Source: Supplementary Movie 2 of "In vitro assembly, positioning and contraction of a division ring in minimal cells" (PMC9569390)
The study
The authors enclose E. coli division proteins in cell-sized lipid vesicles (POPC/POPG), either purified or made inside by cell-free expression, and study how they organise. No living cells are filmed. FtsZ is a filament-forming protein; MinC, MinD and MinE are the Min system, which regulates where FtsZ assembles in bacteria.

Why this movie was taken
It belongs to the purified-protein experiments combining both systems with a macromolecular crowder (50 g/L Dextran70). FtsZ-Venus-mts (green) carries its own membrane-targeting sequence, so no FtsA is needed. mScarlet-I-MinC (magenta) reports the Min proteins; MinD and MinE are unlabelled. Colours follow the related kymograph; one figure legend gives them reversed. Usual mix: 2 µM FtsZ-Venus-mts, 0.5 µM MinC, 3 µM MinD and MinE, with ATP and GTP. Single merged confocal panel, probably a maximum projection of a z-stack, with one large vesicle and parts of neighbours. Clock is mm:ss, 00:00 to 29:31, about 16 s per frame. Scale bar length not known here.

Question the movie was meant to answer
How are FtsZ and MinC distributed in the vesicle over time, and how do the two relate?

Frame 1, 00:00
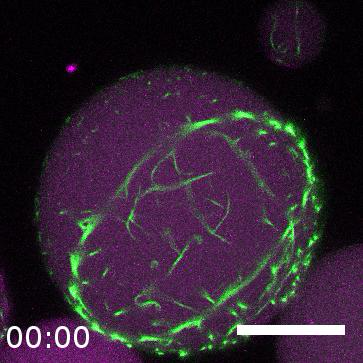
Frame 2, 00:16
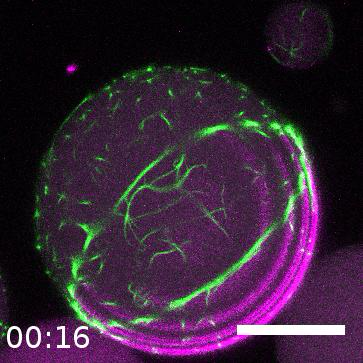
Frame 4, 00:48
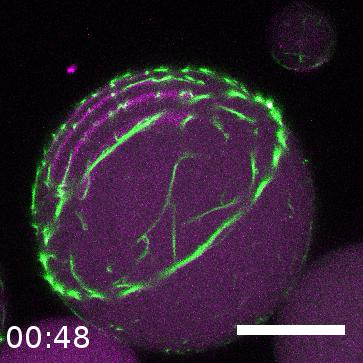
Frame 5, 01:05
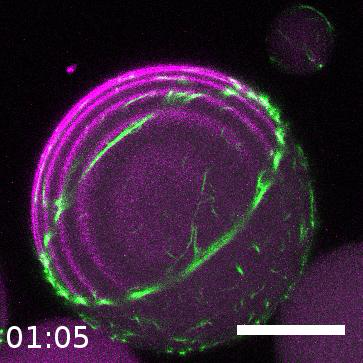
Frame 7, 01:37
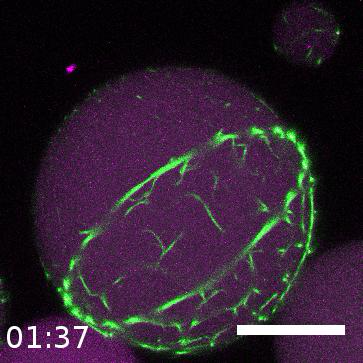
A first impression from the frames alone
The loop narrows substantially before the vesicle is displaced. The notes left open whether vesicle movement turned the loop edge-on. In the sheets the vesicle holds nearly the same position in frames 1, 7 and 10, yet by frame 10 (02:26) the gap between the loop's two sides is roughly half that at frame 7 (01:37). Displacement shows only from frame 13, when the lower-left neighbour has pushed into view. Much of the narrowing therefore came before the visible push, within one alternation of MinC. Inference: MinC trimming on alternate caps drove the FtsZ bundles toward the plane between the poles. Rolling in place is not excluded.

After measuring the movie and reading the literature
FtsZ ring tips edge-on before the vesicle shifts
In one cell-sized lipid vesicle, a ring of the division protein FtsZ appears to narrow to a band within about a minute, before the vesicle moves sideways, and its shape shows that an already complete ring swung by about 20 degrees; what turned it was not settled.

The cause of this event could not be tested: the movie has no fixed membrane mark, and no FtsZ-mts movie without MinC was supplied. What follows is one event in one vesicle.

The first reader saw the wide FtsZ loop become a narrow band before the vesicle was displaced, and inferred that MinC trimming drove the bundles to the plane between the poles. The order of events is confirmed. Fitting a ring on a sphere, the loop's axis ratio falls from 0.50 at frame 6 to 0.17 at frame 9. The vesicle had then completed 5% of its 48-pixel displacement; it reached 21% at frame 11 and 66% at frame 12, a little earlier than the reader stated. Frames at the same Min phase show the same fall.

The shape says what changed. From the start the loop lies close to a great circle, no further from the vesicle centre than later. A tilted planar ring described it better than two untilted bands in 12 of 12 frames from 1 to 12. This is therefore a ring reorienting by about 20 degrees in roughly 50 seconds, rather than a broad zone condensing. The later displacement ran mostly along the tilt axis (inference), so rolling with it is a poor explanation.

What turned is open. The vesicle may have rotated in place; ring and Min axis may have turned together; or Min, including trimming at an oblique angle, may have swung the ring over the membrane. MinC reached far across the centre in all four usable early frames, suggesting that the Min axis was tipped too, but later values scatter widely and the overall correlation is weak (0.31, p=0.10). Filament landmarks disagree: one pair shows a shift unlike its seven one-frame controls, another shows almost none, and half of the two-frame controls match the apparent signal. Apparent tilt also cycles later with Min, up to 14.5 degrees, which limits precision.

The paper reports equatorial placement and small fluctuations. Fig. 2c appears to start after this event. Supplementary Fig. 3 shows a second vesicle whose ring seems to open and close with Min phase, without comment in its legend. The nearest published result I opened describes MinDE patterns rotating actin rings in vesicles. None of four other movies showed this event in the frames sampled. What is left as new is a small measurement: one FtsZ ring changed tilt before its vesicle shifted. It mainly warns that a narrowing loop in a projection need not be a condensing ring.

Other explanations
1. MinC trimming moves FtsZ to the plane between the poles (first reader). Along the ring's own axis it cannot close the loop. If the Min axis lay oblique to the ring, trimming could turn the ring; this remains possible. For: MinC alternates between caps and the ring swings with it. Against: the weak MinC-reach result. Part of the 35%.
2. Rolling caused by the visible displacement. For: both within about 2 min. Against: order in time and direction. About 5% for the main drop.
3. Rotation in place. For: displacement follows 2-3 frames later; filaments in the upper-left cap correlate best at -14 degrees (8 to 9), while 7 of 7 phase-matched one-frame pairs give -3 to +3. Against: that correlation is 0.18; 7 to 8 gives -2 with correlation 0.48 where rotation was expected; for 8 to 10 (-11, 0.23), 7 of 14 usable controls also reach -10 or beyond; ring latitude shifts at the same time.
4. Min turns the ring over the membrane. For: described for actin rings (PMC11607352); Supplementary Fig. 3 shows a second ring changing view with Min phase. Against: nothing decisive.
5. Scan lag: the two faces imaged at different Min phases. For: later Min-period cycling of apparent tilt to 14.5 degrees. Against: too small for 25-35 degrees, and same-phase frames also fall. Below 5%.

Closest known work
PMC11607352 (opened, passages), nearest: MinDE pole-to-pole patterns rotated and positioned fascin-actin rings in vesicles, keeping them perpendicular to the oscillation. Same: ring orientation changes in a Min-containing vesicle. Differs: actin, no MinC, cause attributed to Min. New here: only the measured reorientation of one FtsZ ring, and its order before displacement.
PMC9569390 (source, opened): equatorial ring, with Min oscillation perpendicular to the ring plane; no tilt measurement found.
PMC6823393 (opened, passages): Min-driven liposome deformation and FtsA-FtsZ patterns on flat membranes; no ring reorientation in those passages.
PMC9262947, PMC7756778 (search openings only): Min patterns FtsZ without MinC; FtsZ aligns with the short axis of trapped vesicles.

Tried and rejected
Stage drift: rejected. Two untilted FtsZ bands instead of a tilted ring: scored lower in 12 of 12 frames from 1 to 12; from frame 13 the ring is near edge-on and this comparison no longer discriminates (bands scored higher in frames 13, 24 and 36, lower in 18, 21 and 52). Filament landmarks: a synthetic 12-degree rotation was recovered, but real pairs conflict. MinC arc half-widths: unreliable, because inner arcs are cut where the green ring is subtracted. MinC reach: right direction, not significant overall. Neighbour area: cannot tell push from uncovering. Withdrawn from my first draft: the claim that trimming is excluded; an oblique Min axis could still turn the ring.

